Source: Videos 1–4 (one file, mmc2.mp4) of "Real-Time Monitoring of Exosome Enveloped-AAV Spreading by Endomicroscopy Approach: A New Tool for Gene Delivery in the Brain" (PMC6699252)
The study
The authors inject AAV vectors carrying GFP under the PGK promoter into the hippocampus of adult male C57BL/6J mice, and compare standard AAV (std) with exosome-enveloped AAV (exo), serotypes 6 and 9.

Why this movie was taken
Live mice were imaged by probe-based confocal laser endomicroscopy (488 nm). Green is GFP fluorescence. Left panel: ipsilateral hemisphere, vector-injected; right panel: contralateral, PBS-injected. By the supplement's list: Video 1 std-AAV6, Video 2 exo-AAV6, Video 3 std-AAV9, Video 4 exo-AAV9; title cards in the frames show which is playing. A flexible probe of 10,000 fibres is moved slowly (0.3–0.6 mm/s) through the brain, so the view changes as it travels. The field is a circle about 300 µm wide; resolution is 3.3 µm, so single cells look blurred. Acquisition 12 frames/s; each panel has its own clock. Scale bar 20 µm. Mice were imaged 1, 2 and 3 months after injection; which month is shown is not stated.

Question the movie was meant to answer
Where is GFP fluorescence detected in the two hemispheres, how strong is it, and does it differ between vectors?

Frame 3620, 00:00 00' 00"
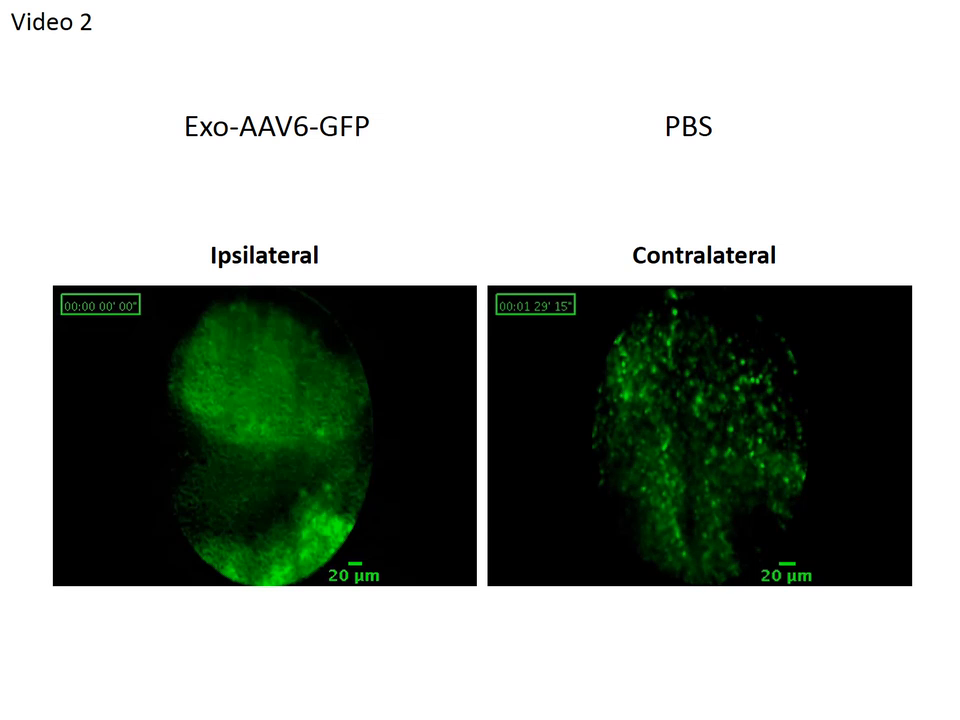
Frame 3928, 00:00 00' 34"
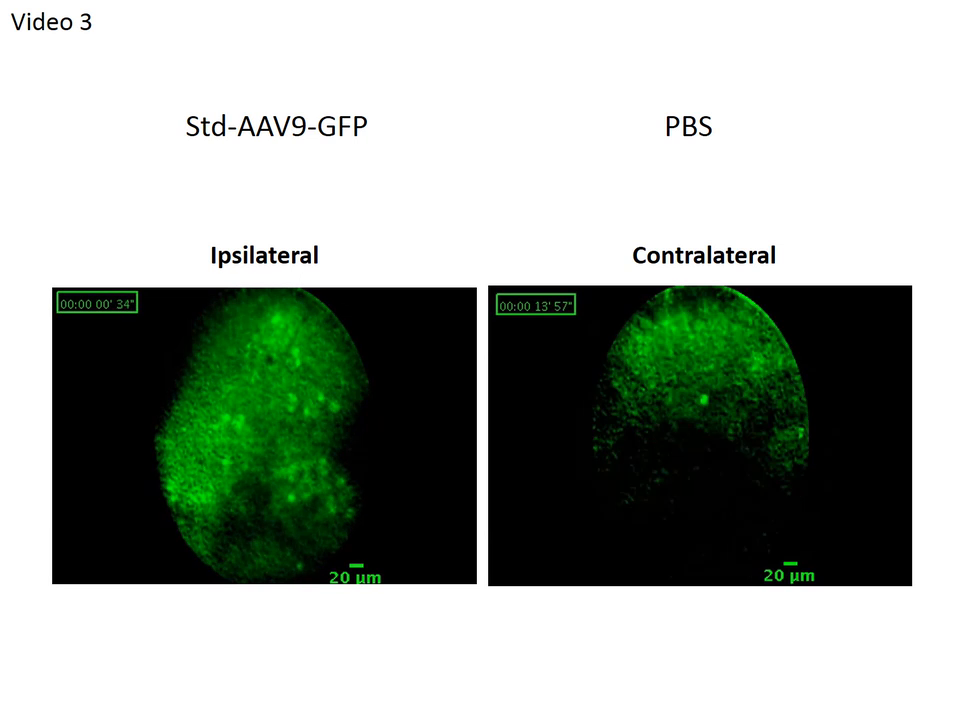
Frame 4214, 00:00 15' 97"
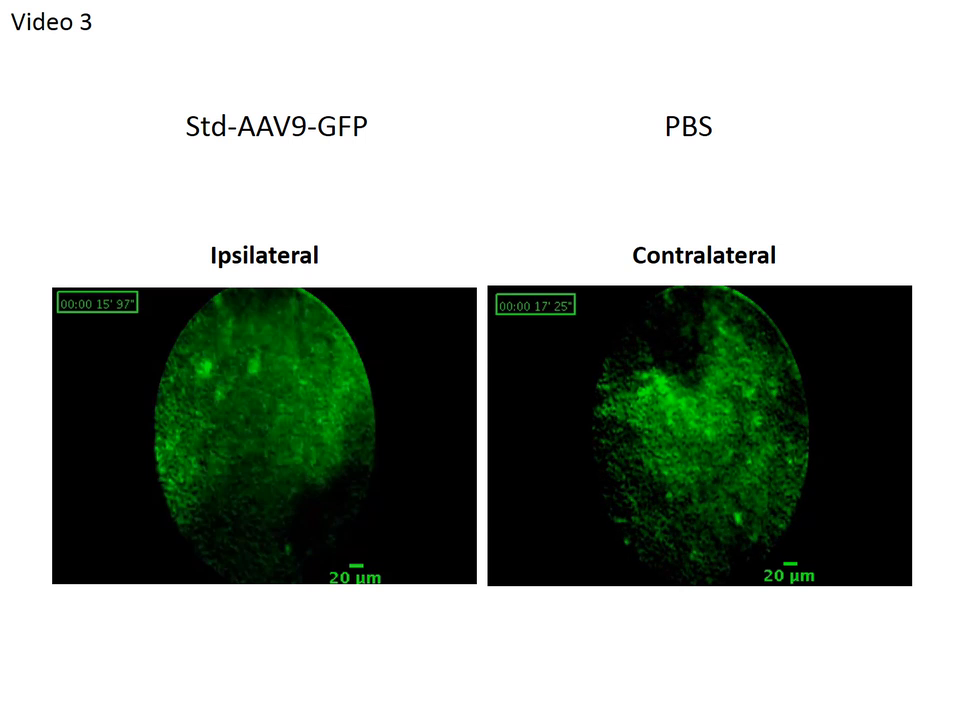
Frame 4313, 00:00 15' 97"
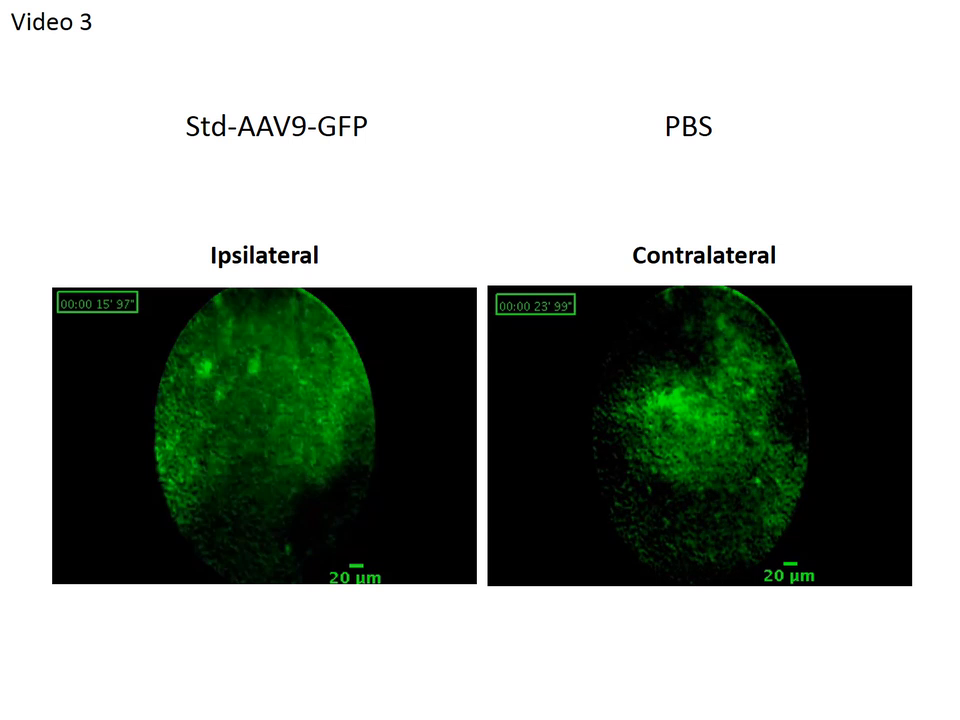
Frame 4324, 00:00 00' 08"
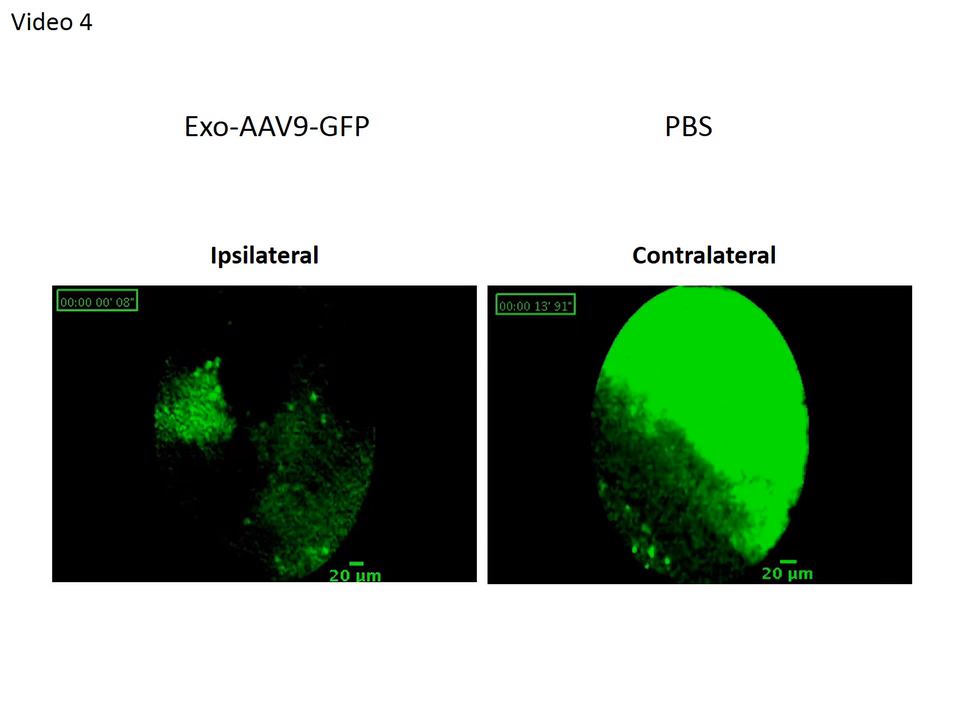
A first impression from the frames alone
The std-AAV9 injected-side clip opens on the same tissue that ends the exo-AAV6 clip. Seen: the outline, hazy lobes and clusters of somata-sized spots at exo-AAV6 clock 18.53 s recur almost spot for spot at std-AAV9 clock 0.34 s, with only a small displacement. Known: two mice would not share a pattern of individually transduced cells. Inference: one recording was probably continued, split or mislabelled during assembly of the supplement. This side of the movie then has no independent std-AAV9 sample, and the vector shown in either clip is uncertain. It says nothing about intent or about the paper's other data.

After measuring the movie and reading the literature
One recording carries two different vector labels
The same patch of glowing brain cells appears on the injected side in the clips of two supposedly different virus groups, and in two figure panels labelled day 31 and day 95, so at least one vector label and one date label is very probably wrong.

Raw file names, acquisition times and animal IDs are not available, so how this arose cannot be tested. What can be tested is whether two clips show the same cells.

AAV-transduced cells form an irregular constellation, unique to one place in one brain. The reader noticed that the injected-side clip labelled exo-AAV6 ends on a constellation with which the std-AAV9 clip begins. This is correct. At the title change the clock resets from 19.72 to 0.34 s and the contralateral picture is replaced, but the injected-side tissue stays. With the field rim masked the two frames correlate at 0.80, against 0.95-0.97 for still neighbours and 0.44-0.64 during motion. Of 21 testable panel pairs this is the only match: 70,721 frame pairs from the other 20 never reach 0.70, and their highest values drop when the rim is masked. Spot matching is 45% against at most 15% for unrelated frames; the rest fails because tissue deforms. The tissue keeps moving in the std-AAV9 clip for about five seconds, so it is not a stale picture.

Figure 6 extends this. The injected-side panel 6H (std-AAV9, day 31) shares 15 of 16 spots with the std-AAV9 opening and 12 of 16 with the exo-AAV6 ending. Panel 6J (std-AAV9, day 95) shares 10 of 11 with the exo-AAV6 clip at 12.5-13.1 s. Seventeen unrelated frames share at most 5. Against this, 6J does not match the std-AAV9 opening directly: 4 of 11 spots, because the tissue moved in between. Following local patches, 6 of 7 from the 6J view are found again in that opening above every null patch, and the cells can be followed by eye. I therefore think 6H and 6J come from one session, at about 90%.

Seen: one tissue, two vector labels; two day labels within one uncut clip. Inferred: a session was restarted or split and filed under different names. It is more likely std-AAV9 (about 70%), in which case the wrong panel is the injected side of Video 2. The reader's statement that the std-AAV9 side lacks its own sample is one of two possibilities.

The paper does not mention it and I found no correction in PubMed Central. Overlapping fields standing for different conditions are a known kind of duplication, often possibly honest error (PMC4941872). The reach is limited: one clip junction and two figure panels, all on the injected side. The contralateral panels, on which the main claim rests, showed no match, except one too dark to test. The graphs cannot be traced to this clip, and nothing here bears on intent.

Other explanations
1. Two mice with similar anatomy, or a shared fibre pattern or field edge: under 1%. Test: rim masking and all-panel comparison; 0 of 20 other pairs match. The high unmasked values elsewhere fall on masking: 0.60 to 0.36, 0.56 to 0.01 and 0.53 to 0.02.
2. Codec or transition persistence: under 1%. Clock, crop and contralateral image change, and the tissue evolves for about 5 s.
3. Error in joining the files for this scan: under 2%. Title and restarted clock belong to the clip; Figure 6H independently shows the tissue as std-AAV9.
4. Both vectors in one hemisphere: about 1%. Methods describe one vector on one side and PBS on the other.
5. For 6H and 6J only: the same mouse re-imaged at the same cells on two dates: about 5%. The probe is reinserted; yet 6J fits 10 of 11 spots at about 12-13 s and 6H fits 12 of 16 at 19.7 s of the same uncut clip. Against my reading: the two views differ by tissue deformation and are linked through moving frames (6 of 7 patches), not by one direct match.

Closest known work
PMC6699252 (source, opened): same images, no mention of shared tissue. PMC4941872 (Bik et al. 2016, opened) is the nearest: 3.8% of 20,621 papers had a duplication problem; its category II is overlapping fields of one specimen standing for different conditions. Same: the kind of overlap. Left as new: only this instance, in supplementary video and across two time-point panels. PMC12505991 (automated duplicate detection) not opened. Two searches found no correction in PubMed Central; the journal site and PubPeer could not be searched.

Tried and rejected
Scripts in checks gave no output; reruns in checks were lighter, and the spot-count null was cut by time at 17 frames. In the earlier spot-brightness test with 564 other panel images, 6H scored 2.98 (others at most 1.01) and 6J 2.87 (others at most 1.41), but 6J against frame 3925 also scored only 1.41, so there is no direct rigid 6J-to-Video 3 match. Other apparent panel matches vanished or dropped with the rim masked. The likeness between the std-AAV6 opening and the std-AAV9 contralateral opening was rejected (maximum 0.28 for that panel pair). Figure 6E and 6G look alike in layout, but no shared cells were shown; not claimed. Figure files could not be read by script, so spots were digitised by eye.

